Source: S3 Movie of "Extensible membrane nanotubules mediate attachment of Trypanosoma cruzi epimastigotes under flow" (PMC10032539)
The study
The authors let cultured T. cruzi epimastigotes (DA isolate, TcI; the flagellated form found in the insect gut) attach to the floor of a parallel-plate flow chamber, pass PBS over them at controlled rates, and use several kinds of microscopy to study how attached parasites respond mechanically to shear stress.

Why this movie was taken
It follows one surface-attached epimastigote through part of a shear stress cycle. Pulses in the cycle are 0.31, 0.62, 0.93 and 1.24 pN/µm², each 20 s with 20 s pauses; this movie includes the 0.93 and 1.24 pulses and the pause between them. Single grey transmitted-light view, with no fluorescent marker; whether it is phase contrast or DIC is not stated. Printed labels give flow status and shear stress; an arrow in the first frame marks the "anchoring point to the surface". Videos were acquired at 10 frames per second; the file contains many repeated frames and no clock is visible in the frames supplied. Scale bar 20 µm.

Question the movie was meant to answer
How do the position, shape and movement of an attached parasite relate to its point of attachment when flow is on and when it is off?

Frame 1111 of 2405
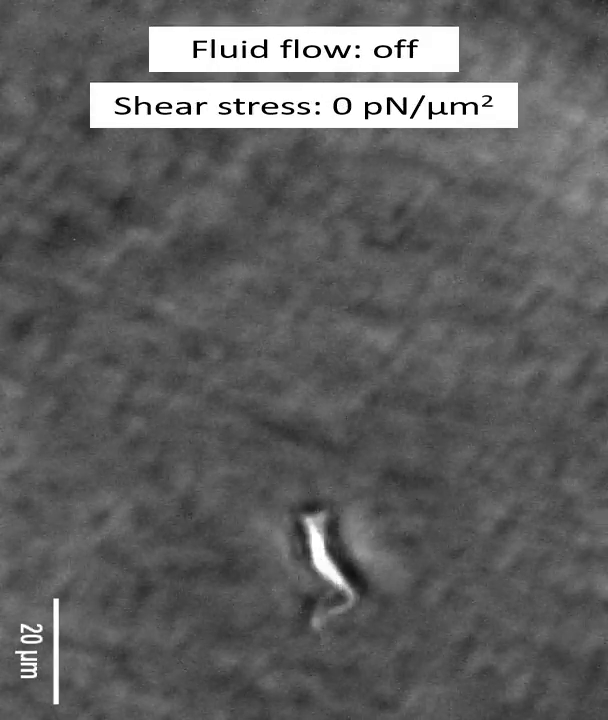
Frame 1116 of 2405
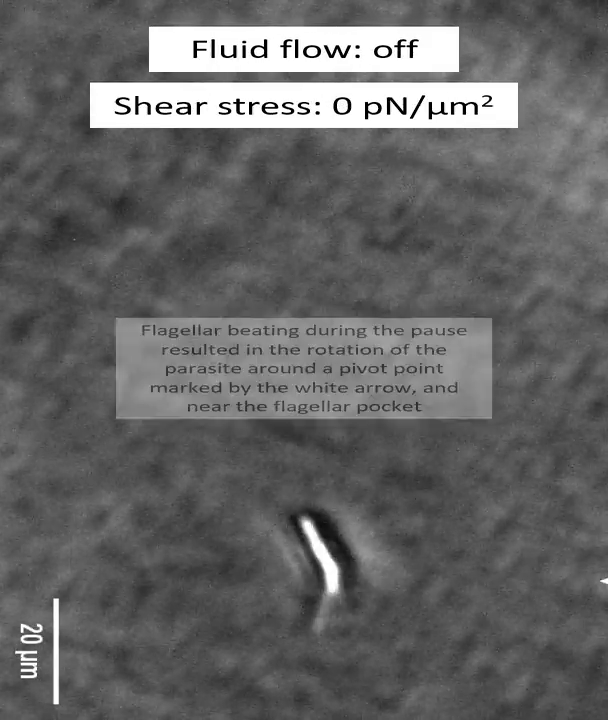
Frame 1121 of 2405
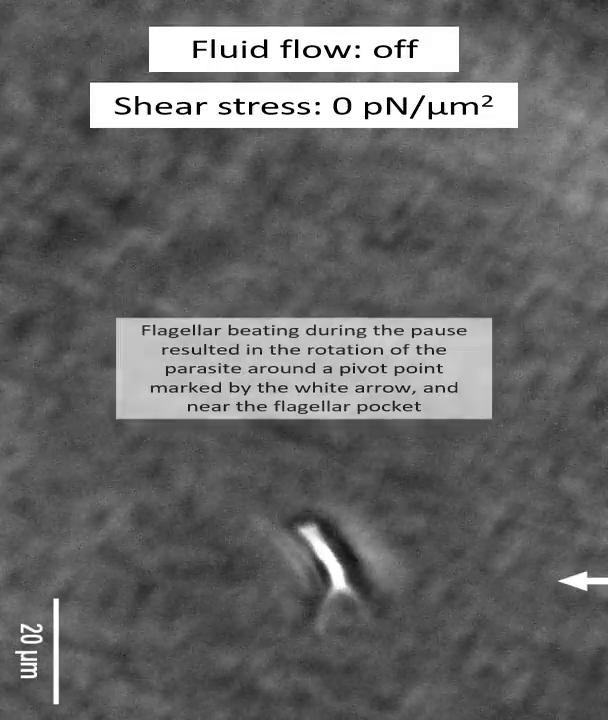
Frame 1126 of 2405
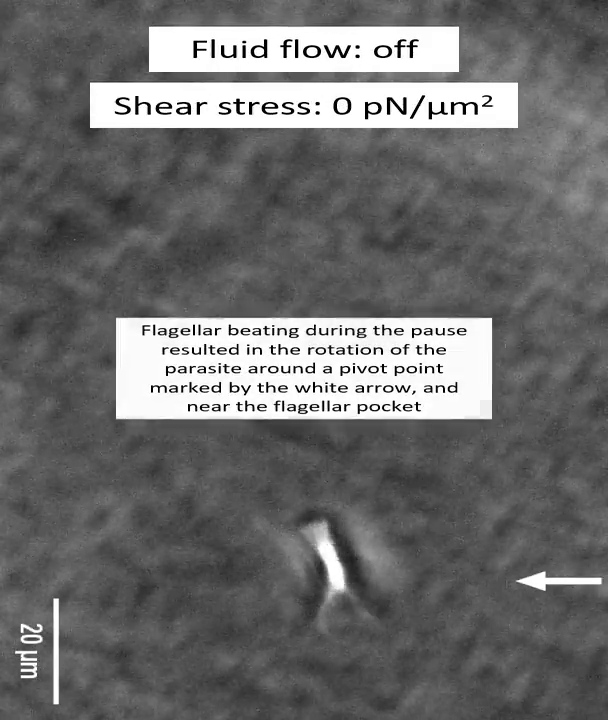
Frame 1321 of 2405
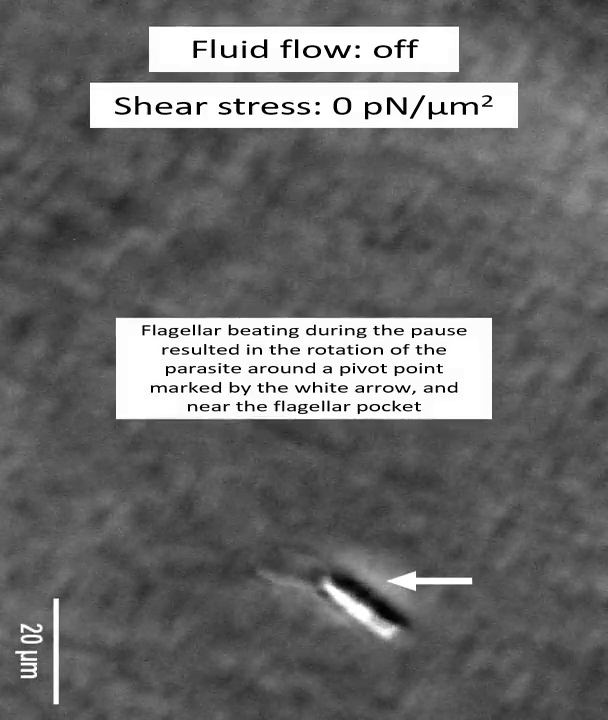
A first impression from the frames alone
Fast beating may recover later after the second, stronger pulse, even at a similar distance from the anchor. Seen: after the 0.93 pulse, the flagellum is already a faint, blurred loop at 961 and 1029. After the 1.24 pulse, the sampled views at 2126, 2195, 2263 and 2332 show a crisp chevron, always bent to the same side. Clear doubling of the flagellum and posterior end reappears only at 2401. The visible flagellar tip is only several micrometres from its frame 1 position both in the early blurred views and in the late crisp ones. Inference: distance from the anchor, and so tether tension if the link is the same, does not by itself set the beat. The flagellum may keep a memory of load or extension through mechanosensitive ion entry, membrane tension or fatigue. A tip-held rather than pocket-held geometry could also damp the beat. Earlier notes mention incomplete recovery but do not make this position-matched comparison.

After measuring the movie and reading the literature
Flagellum beats less after the second pulse
In one attached parasite, the flagellum was blurred (a sign of fast beating) in 9 of 63 frames after the stronger second flow pulse against 30 of 60 after the previous pulse, but the first blur came equally soon, so beating was less sustained rather than late, and the cause is untested.

The tests that could show a load memory were not possible: one cell, one pair of stops, and no movie with randomised or repeated pulses. The test of delay that could be run came out against it. The first blurred frame comes about 1.1 s after retraction starts following the 0.93 pulse and 0.9 s following the 1.24 pulse, and the number of blurred bouts is similar, 9 and 8.

What remains is a difference in how much the flagellum beats. An attached T. cruzi epimastigote is pulled away on a thin membrane tether and drifts back when flow stops. My arc-intensity score catches visibly blurred rotation in 28/28 frames and marks 1/109 frames under 0.93 flow. Over about 10 s of retraction and rest, 30/60 frames are blurred after the first pulse and 9/63 after the second, in the same direction at four thresholds. With the visible tip at a median 8.8 µm from the anchor both times, the counts are 12/19 and 3/16. Tip distance therefore does not set the beat alone in this cell. The source already shows something close in another cell: the flagellum resumes beating while the filament is still out.

The reader's description needs correcting. Blurred or doubled frames lie between the sampled chevrons (2181, 2216, 2231, 2246, 2256), with a flip at 2356. The bend changes side. The quiet stretch is about 3 s (2261-2351), with one blurred frame of 19. A crisp bout also occurs in the first pause, and the opening baseline is crisp at first (2/27 blurred, then 12/33). If that baseline follows the weaker 0.62 pulse, as the protocol implies, it argues against delay rising with strength. The last window is cut at 9.8 s.

The cause is untested. I favour altered or added attachment acting on an episodic beat (about 45%) over episodic beating sampled once (about 35%). Between the two periods the tether end moves and the cell pivots near its flagellar pocket. In both periods the body halts at nearly the same place and then jumps, which may be release of an extra hold. Yet no second contact is resolved, and the first halt coincides with much blur. The authors report reduced movement without flow in strongly attached cells, increasing with time on the surface. Focus change is not excluded.

Fig 7 shows this cell but not its last rest. The comparison after successive pulses is not in the parts of the paper I read. What is new is one count in one cell.

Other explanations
1) Ordinary episodic beating sampled once, with a truncated final window: about 35%. For: equal latency (1.1 v 0.9 s), similar bouts (9 v 8), crisp bouts in all three off periods, opening baseline 2/27 blurred at 1-135. If frame 1 is about 10 s into the pause after the weaker 0.62 pulse (inferred), that low blur speaks against a delay that grows with strength. Against: 30/60 v 9/63, kept at four thresholds.
2) Load or extension memory (ion entry, membrane tension, fatigue): about 8%. For: less blur follows the stronger pulse. Against: equal latency and the baseline above; strength, order, time on the surface and geometry are confounded. Needs randomised single pulses, many cells and a calcium reporter: cannot be run here.
3) Focus, height or out-of-plane beating changing the apparent blur: about 12%. Not separated by the measure. Against: 2261-2351 shows nearly unchanged shape (angle SD 6.8 deg), though 0.17 s sampling of 100 ms exposures limits this.
Tip-anchor distance alone setting the beat: not supported in this cell (12/19 v 3/16 at 8.8 um), but distance is only a proxy for tension and tip position is uncertain when blurred.

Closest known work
Nearest: PMC10032539 (source, opened). Same cell; reports arrest under flow, resumption with the tether still attached, and reduced beating of strongly attached cells without flow. Left as new: only the blur count after two successive pulses in one cell (30/60 v 9/63).
PMC7616081 (opened, passages): Chlamydomonas, recovery of beating after fluid impulses and beat-interval correlations over hundreds of beats; pipette-held alga, no tether.
PMC10128032 (opened, passages): T. cruzi amastigote flagella beat quasiperiodically (about 0.7 Hz, highly variable); other stage, very short flagellum.
PMC10195081 (opened, passages): attached Leishmania haptomonad-like flagella keep some movement; no flow.
PMC11520290 (opened, only references matched): not informative. Searches in checks (titles and openings) showed no report of pulse-dependent beat recovery in trypanosomatids; a limited search.

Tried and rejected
Repeated frames: kept frames are distinct. Late label: retraction starts about 18 file frames before each label; aligning to it keeps the contrast. First segmentation put its anterior point along the flagellum, so it was replaced by a fixed body length plus arcs. Arc width was not used because body signal inflates it (2166). Arc values at 1536-1706 are caption artefacts and frames 1260-1480 were left out. Significance tests were not used, as frames are not independent and there is one pair of stops.

